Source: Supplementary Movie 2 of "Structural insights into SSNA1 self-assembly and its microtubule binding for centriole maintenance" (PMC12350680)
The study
The authors determine the structure of C. elegans SSNA-1 fibrils by cryo-EM, test fibril assembly and microtubule binding in vitro, and use CRISPR-edited worms to ask what the protein does in embryos.

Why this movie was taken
It shows the early divisions of a live C. elegans embryo homozygous for ssna-1(Δ), a precise deletion of the ssna-1 open reading frame. Supplementary Movie 1 is the matching wild-type embryo. The embryo expresses GFP::histone (chromosomes) and GFP::SPD-2 (centrosomes), both in green, and mCherry::β-tubulin (microtubules), in red. The two GFP markers share one colour and must be told apart by shape and position. Single panel, spinning disk confocal, 60× objective. The related figure covers the 2-cell to 8-cell stages. The printed clock runs from 00:00 to 43:00, read here as minutes:seconds, over 44 frames (about 1 min per frame). No scale bar is visible in the frames supplied.

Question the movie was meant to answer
How do chromosomes, spindles and centrosomes behave during the early divisions of an embryo lacking SSNA-1?

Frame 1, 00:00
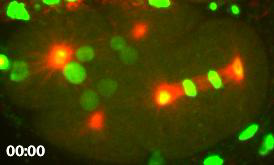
A *C. elegans* embryo depends on each blastomere building a spindle with exactly two poles. Each pole is a centriole pair in pericentriolar material that contains SPD-2 and nucleates microtubules; chromosomes align between the poles, and each daughter receives one complete set. Normally the anterior cell, AB, divides shortly before its posterior sister, P1. This mutant tests whether centrosome number and bipolarity hold without SSNA-1.

Here the posterior cell, probably P1, is in bipolar anaphase: two compact histone plates are separating between two SPD-2-positive poles. Its posterior pole is already flattened into a disc, almost twice as long as wide. Cortical pulling may cause this, as it does at the posterior centrosome of wild-type one-cell embryos; in the matching wild-type movie, though, this pole is still round when the plates are equally far apart.

The anterior cell has apparently already failed. Three asters stand where two are expected, and six round, decondensing nuclei lie among them, two facing each aster. The simplest reading is a tripolar anaphase: chromosomes formed a plate between each pair of poles, and each plate split, so every pole received two partial sets. The nuclei differ in size or brightness, which fits unequal shares, although depth also affects this. SPD-2 is obvious only at the anterior-most aster; the other two may be weaker poles or out of focus. How the extra pole arose precedes the movie.

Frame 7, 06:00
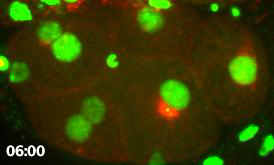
P1 finishes a normal bipolar division while the anterior cell's failure becomes fixed in its daughters. P1's plates move apart, lose their midzone microtubules by about 02:00, and swell into one round nucleus each, presumably EMS and P2. Their asters shrink and SPD-2 contracts to small foci, as expected when pericentriolar material disperses at mitotic exit. In P2 the tubulin spreads along the nucleus's posterior edge, while EMS retains a compact aster.

The anterior asters fade earlier, and each had two nuclei beside it, supporting tripolar anaphase. Faint boundaries now run between these groups, so cytokinesis has probably made three daughters instead of two. Two nuclear pairs stay separate; the third looks like one nucleus by 04:00, through fusion or overlap in depth.

A small, bright crescent of chromatin appears at 01:00 where the groups meet, and stays compact while the nuclei swell. It is probably the second polar body rather than chromosomes left behind: in the matching wild-type movie a compact body at the embryo's surface slides in between the AB daughters at the same stage and takes the same shape.

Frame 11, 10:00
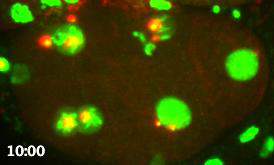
The anterior cell's daughters enter mitosis together, each with two partial nuclei, while EMS and P2 stay in interphase. The AB lineage's faster cycle therefore survives the failed division. Chromosomes condense into threads by 08:00 as the asters gain SPD-2 and tubulin, the normal centrosome maturation.

Centrosome number differs between these sisters. The anterior-most cell has four asters around its nuclei at 08:00–09:00, so extra poles have recurred; two of them draw together or overlap by 10:00. The cell below it shows two, one over each nucleus by 10:00. The third has one strong and one weak aster, and its chromosomes are scattering, probably after envelope breakdown. This cell clearly has two nuclei at 07:00, so their earlier single appearance was overlap, not fusion.

The compact chromatin crescent moves up to this third cell's chromosomes, so this cell has probably engulfed it. AB-derived cells normally engulf the second polar body, about five minutes after the four-cell stage (PMC11581207), and its chromatin stays condensed while theirs changes shape.

EMS looks normal so far: its SPD-2 resolves into two foci separating along the nucleus.

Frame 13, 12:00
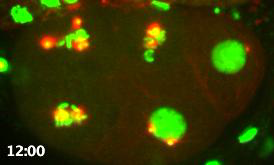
All three AB-derived cells are now building spindles, but none has yet organised a clear plate midway between two separated poles. In the two anterior cells, the hazy nucleoplasmic histone around the threads has gone by 11:00, so nuclear envelopes have broken down and microtubules can reach the chromosomes. The anterior-most cell has three clear asters. Its chromosomes gather between them, mostly near one, as expected when several poles compete for kinetochores.

In the cell below it, chromosomes from both nuclei cluster around two asters that draw closer together by 12:00. Microtubules have probably joined the two sets into one short spindle, although a spindle tilted in depth would also look short. The third cell's scattered chromosomes collect around two closely spaced asters, while the compact crescent stays outside, as expected if it is a polar body enclosed in its own membranes; in the wild-type movie it likewise stays beside the AB-derived spindles.

EMS and P2 keep intact nuclei. EMS's two centrosomes move farther apart along its envelope, so its preparation for bipolar division still looks normal.

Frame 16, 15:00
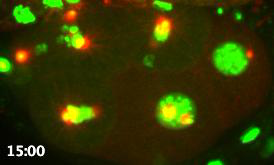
The anterior-most cell is segregating its chromosomes among three poles, probably unequally. Most chromosomes sit by one aster at 13:00, then break into several clumps by 14:00 as the asters spread apart. A small clump lies toward the outermost aster by 15:00, so that pole may receive only a few chromosomes.

In the cell below, both partial sets join one bipolar-looking spindle. They form two parallel bands at 13:00, then one elongated mass by 15:00, heavier at one pole, with no clean anaphase split. The third cell's chromosomes are now a compact block between a strong and a weak aster. The crescent fades outside it, through decondensation or a shift in depth.

EMS enters prophase: its chromatin condenses from 13:00 while its asters grow. They now overlie the nucleus and look closer together, probably because nucleus and centrosomes have turned in depth. P2 lags, as in wild type, with slightly granular chromatin and one visible, growing aster.

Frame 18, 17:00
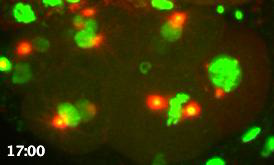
The AB-derived cells leave mitosis with their chromosomes unevenly divided, while EMS builds a normal-looking spindle. In the anterior-most cell, the clumps round up and decondense into several nuclei of different sizes, the largest beside one aster and a small one toward the outermost pole. The cell below does segregate: its single mass becomes two nuclei by 16:00, brighter at the stronger pole, although depth may exaggerate the difference. In the third cell, one nucleus forms by the strong aster; a fainter chromatin patch and the weak aster fade, perhaps out of focus. The old crescent persists as a small, dimmer ring, as a polar body being degraded might.

EMS's asters lie on opposite sides of its nucleus at 16:00, supporting the earlier tilt reading. Its nucleoplasmic haze then disappears, indicating envelope breakdown, and its chromosomes gather into a nearly complete plate by 17:00.

P2 enters prophase, and its centrosome number no longer looks normal. Its strong centrosome shifts around the nucleus, and by 17:00 two weaker tubulin foci have appeared on the nucleus's other sides, one to the left and one at the upper right with a speck that may be SPD-2. Three foci are more than a two-pole spindle needs.

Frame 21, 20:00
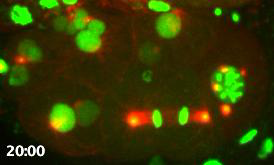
P2 appears to have inherited too many centrosomes or centrosome fragments, while EMS divides normally. Four tubulin foci surround P2's prophase nucleus by 18:00, one strong and three weak, and by 20:00 the weak ones have caught up. The lower one clearly contains SPD-2 and the upper-right one is mostly tubulin; SPD-2 in the other two is harder to separate from histone. Extra centrioles or split pericentriolar material could explain this. In another study of ssna-1(Δ) embryos, all poles of the multipolar spindles examined contained centriole proteins, and sperm-derived centrioles broke into one bright and two dim pieces (PMC12141670), so centriole fragmentation is the likelier guess. P2's chromosomes condense into distinct rods but remain within a round nuclear outline, so its spindle has not yet formed.

EMS aligns its chromosomes by 18:00 and separates two clean plates by 19:00. Plate-to-pole distance then hardly changes while the poles move apart, so spindle elongation (anaphase B) does most of the separation.

The AB-derived nuclei swell as their asters shrink. The third cell's faint second nucleus reappears with a weak focus, supporting a second division product at another depth.

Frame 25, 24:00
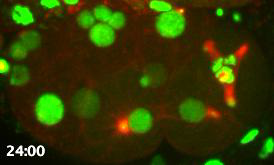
P2's extra poles are now functional: it builds a spindle with four of them and begins pulling its chromosomes apart several ways. Its nuclear haze disappears by 21:00, indicating envelope breakdown, and the chromosomes gather among the foci by 22:00. By 24:00, three poles have moved outward on thick microtubule bundles, while the fourth sits inside a ring of chromatin, probably a pole seen end-on. Gaps now divide the chromatin into clumps, suggesting early anaphase and unequal shares. Because all four foci organise microtubules, they are more than inert fragments, but the markers here do not distinguish extra centrioles from split pericentriolar material.

EMS, which had two poles, completes a clean division. Its furrow cuts in from one side from 21:00, and each daughter, presumably MS and E, has one round, decondensed nucleus. E's centrosome stretches out as its pericentriolar material disperses.

The AB-derived nuclei stay separate and swell. The old chromatin ring becomes a filled sphere by 22:00, beside the third cell's faint nucleus. This favours a degrading polar body over a micronucleus: after engulfment, polar-body histones spread to fill the phagosome once the corpse membrane breaks, about ten minutes later in control embryos (PMC11581207).

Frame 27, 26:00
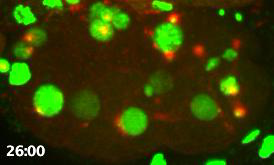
P2 commits to an unequal multipolar anaphase. By 25:00 its chromatin has split into three masses: two small ones face the upper poles and one mass with about two and a half times their projected area stays with the lower pair. The fourth pole remains against this large mass, so four poles produce three chromatin groups, and at least one pole may receive none in this plane. By 26:00 the thick microtubule bundles have shortened into isolated foci, as expected when spindles disassemble at mitotic exit, which probably leaves these shares fixed.

The AB descendants meanwhile re-enter mitosis, and centrosome excess recurs. The third cell's large nucleus had one obvious focus at 24:00; by 26:00 its chromatin is granular and four foci surround it, with the upper and lower ones strongest. Foci also grow beside the anterior-most cell's several nuclei.

MS and E remain in interphase with single nuclei as their pericentriolar material disperses. A short tubulin bar persists between them, probably the midzone remnant.

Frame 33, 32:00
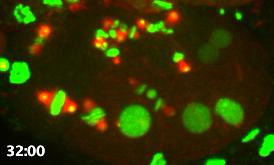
The AB descendants enter mitosis nearly together, but pole number decides their outcome cell by cell. Where the third cell's large nucleus stood, chromosomes form bars among four strong poles at 29:00. The two inner poles close up and read as one by 31:00; by 32:00 a small group has left with the lower pole and most chromatin lies between the upper ones: an unequal multipolar anaphase. The anterior-most cell's main nuclear cluster breaks down into many clumps among about five poles.

Other descendants recover bipolarity. Both nuclei of the cell below have two-pole spindles; the brighter aligns a tight plate by 32:00. The two faint nuclei by the outermost anterior pole, one aster each, pool their chromosomes on one thin two-pole spindle. The third cell's faint nucleus forms a thin plate at 31:00, then two separating bands. Bipolar geometry cannot restore chromosomes lost earlier. The compact sphere stays round between those bands and takes no part, as expected of an engulfed polar body; the wild-type body also lies beside a faint dividing nucleus.

P2's unequal shares are now packaged into two small, faint nuclei and one larger nucleus, as its asters fade. MS and E stay in interphase.

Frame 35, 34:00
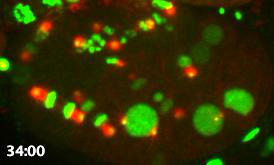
Pole number again separates clean segregation from faulty segregation in the AB lineage. In the descendants of the cell below, the brighter chromosome plate holds at metaphase through 33:00, then splits within a minute into two compact, similar plates, and its neighbour splits too. This abrupt release suggests cohesin is cleaved normally and that bipolar spindles still work without SSNA-1.

The anterior-most cluster's poles spread apart with clumps scattered among them; some form a ring at 34:00, probably chromosomes around a spindle axis seen end-on. A thin spindle nearby divides a faint chromatin set in two. Where the third cell's large nucleus stood, chromatin fragments trail between the upper poles, probably attached to both, while the lower group rounds up into a small nucleus. The compact sphere still stays between its separating neighbours.

MS matures two centrosomes, growing SPD-2 and tubulin on opposite sides of its intact nucleus. E's visible centrosome begins brightening later, consistent with MS leading E in wild type.

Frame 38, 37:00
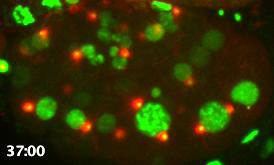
The AB descendants leave mitosis, and their nuclei now record how each spindle performed. In the cell below the anterior-most one, the bipolar-divided plates swell by 37:00 into single round nuclei, the brighter pair similar in size. In the anterior-most cluster, most chromatin from the ring stays with one pole while small pieces move toward the other. These scattered groups re-form as several small, lobed nuclei, probably because nuclear envelope forms around chromosome groups too far apart to merge. The faint set's two poles draw back together and its chromatin groups come to lie side by side, suggesting failed separation or tilting in depth.

The EMS daughters remain orderly. MS enters prophase, its chromatin condensing as both asters enlarge. E follows: its two close centrosomes separate to opposite sides of the nucleus by 37:00 as its chromatin becomes granular. P2's large nucleus stays smooth, with only a tiny focus visible, consistent with a slower cycle. The compact sphere still does not swell.

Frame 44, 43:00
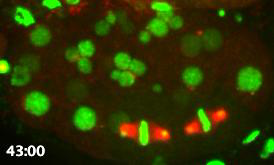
MS and E both reach bipolar metaphase, so the EMS branch has kept two working poles through a second round without SSNA-1. MS leads by about a minute: its nucleoplasmic haze is gone by 41:00 as chromosomes gather between its poles, and it has a plate by 42:00. E's chromosomes are still scattered then, but align by 43:00. Such fast congression suggests effective kinetochore attachment. The defect is therefore variable between lineages, although the movie ends before anaphase shows whether these plates segregate evenly.

The AB descendants enter interphase, dispersing their pericentriolar material. In the anterior-most cluster, the lobed groups become separate round nuclei, three around one fading focus and four around another, while the bipolar-divided sisters below each swell into one large nucleus. The faint set beside the cluster also ends as two separate round nuclei, with a thin tubulin line between them at 38:00–41:00, so its poles' earlier approach was probably tilt rather than failed separation. P2's large nucleus stays uncondensed; a small tubulin focus appears beside its two faint nuclei. The compact sphere dims without condensing alongside MS, as a polar body being degraded would, although a depth shift could also dim it.

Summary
Equal inheritance depends on two centrosomes per cell, each recruiting SPD-2 and nucleating microtubules, so that chromosomes are pulled toward only two poles. Without SSNA-1, this number fails in some cells. At 00:00 the anterior cell already has three asters and six nuclei, probably after tripolar anaphase, while P1 divides normally.

The apparent AB-derived daughters re-enter mitosis by 08:00–10:00. One gathers chromosomes among three poles and partitions them unevenly by 17:00. Another joins two nuclei on one two-pole spindle. EMS divides cleanly at 19:00–20:00, but its sister P2 shows three tubulin foci at 17:00 and four from 18:00, and splits its chromatin into three unequal groups by 25:00.

At 29:00–34:00, some AB descendants are multipolar, with four or five poles, while others divide on two. By 43:00, scattered chromatin has become clusters of separate nuclei, whereas MS and E stand at bipolar metaphase. Condensation, centrosome maturation and bipolar anaphase can therefore proceed without SSNA-1.

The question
The movie answers this clearly at the level of behaviour and partly at the level of cause. Some cells gain extra tubulin-nucleating poles, SPD-2 being clear at many of them, build multipolar spindles, segregate chromosomes unequally and become multinucleate; others remain bipolar. Frames at 00:00, 18:00, 25:00 and 32:00 show the defects; 19:00–20:00, 34:00 and 43:00 show successful bipolar organisation. In the matching wild-type movie every spindle examined has two poles.

Extra centrioles, detached centrioles and split pericentriolar material look alike without a centriole marker. The first failure precedes the movie, and depth can hide foci. One embryo per genotype cannot give a frequency. Another study of ssna-1(Δ) does: 89.7% of embryos built a multipolar spindle between the second and fourth cycles, all poles of the spindles examined contained centriole proteins, and paternal centrioles fragmented (PMC12141670). It found almost no such defects before the four-cell stage, so this embryo's AB failure is unusually early.

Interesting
First, P2's extra foci appear after P1's two-pole division, while sister EMS keeps two. At 18:00 one P2 focus is strong and three are weak, which resembles an intact centrosome plus fragments; by 20:00 they are nearly even. P1's posterior pole was also flattened earlier in anaphase than in the wild-type movie. The asymmetry is clear here; that pulling or a fragile centriole causes it is a guess, since the other study found no lineage bias. Imaging SAS-4 or SAS-7 with SPD-2, with and without reduced GPR-1/2 pulling, would help.

Second, extra poles do not visibly slow P2. It takes three to four minutes from envelope breakdown to chromatin separation, against about two in EMS; wild-type P2 takes about four against three in EMS. The P2 lag is therefore probably normal, and any checkpoint delay is too small for one-minute sampling. The whole mutant clock also runs faster (P1 anaphase to EMS anaphase takes 19 minutes, against 25), perhaps from temperature. Faster imaging of more embryos, with and without MDF-1, would test for a brief delay.

Third, the compact chromatin body that appears at 01:00 is probably the second polar body, not a micronucleus. The wild-type movie shows the same body entering with the AB furrow, and its change from ring to filled sphere at 20:00–22:00 matches histone dispersal in the polar-body phagosome (PMC11581207). If so, its engulfment and breakdown proceed despite AB's failed division. A membrane marker would confirm this.

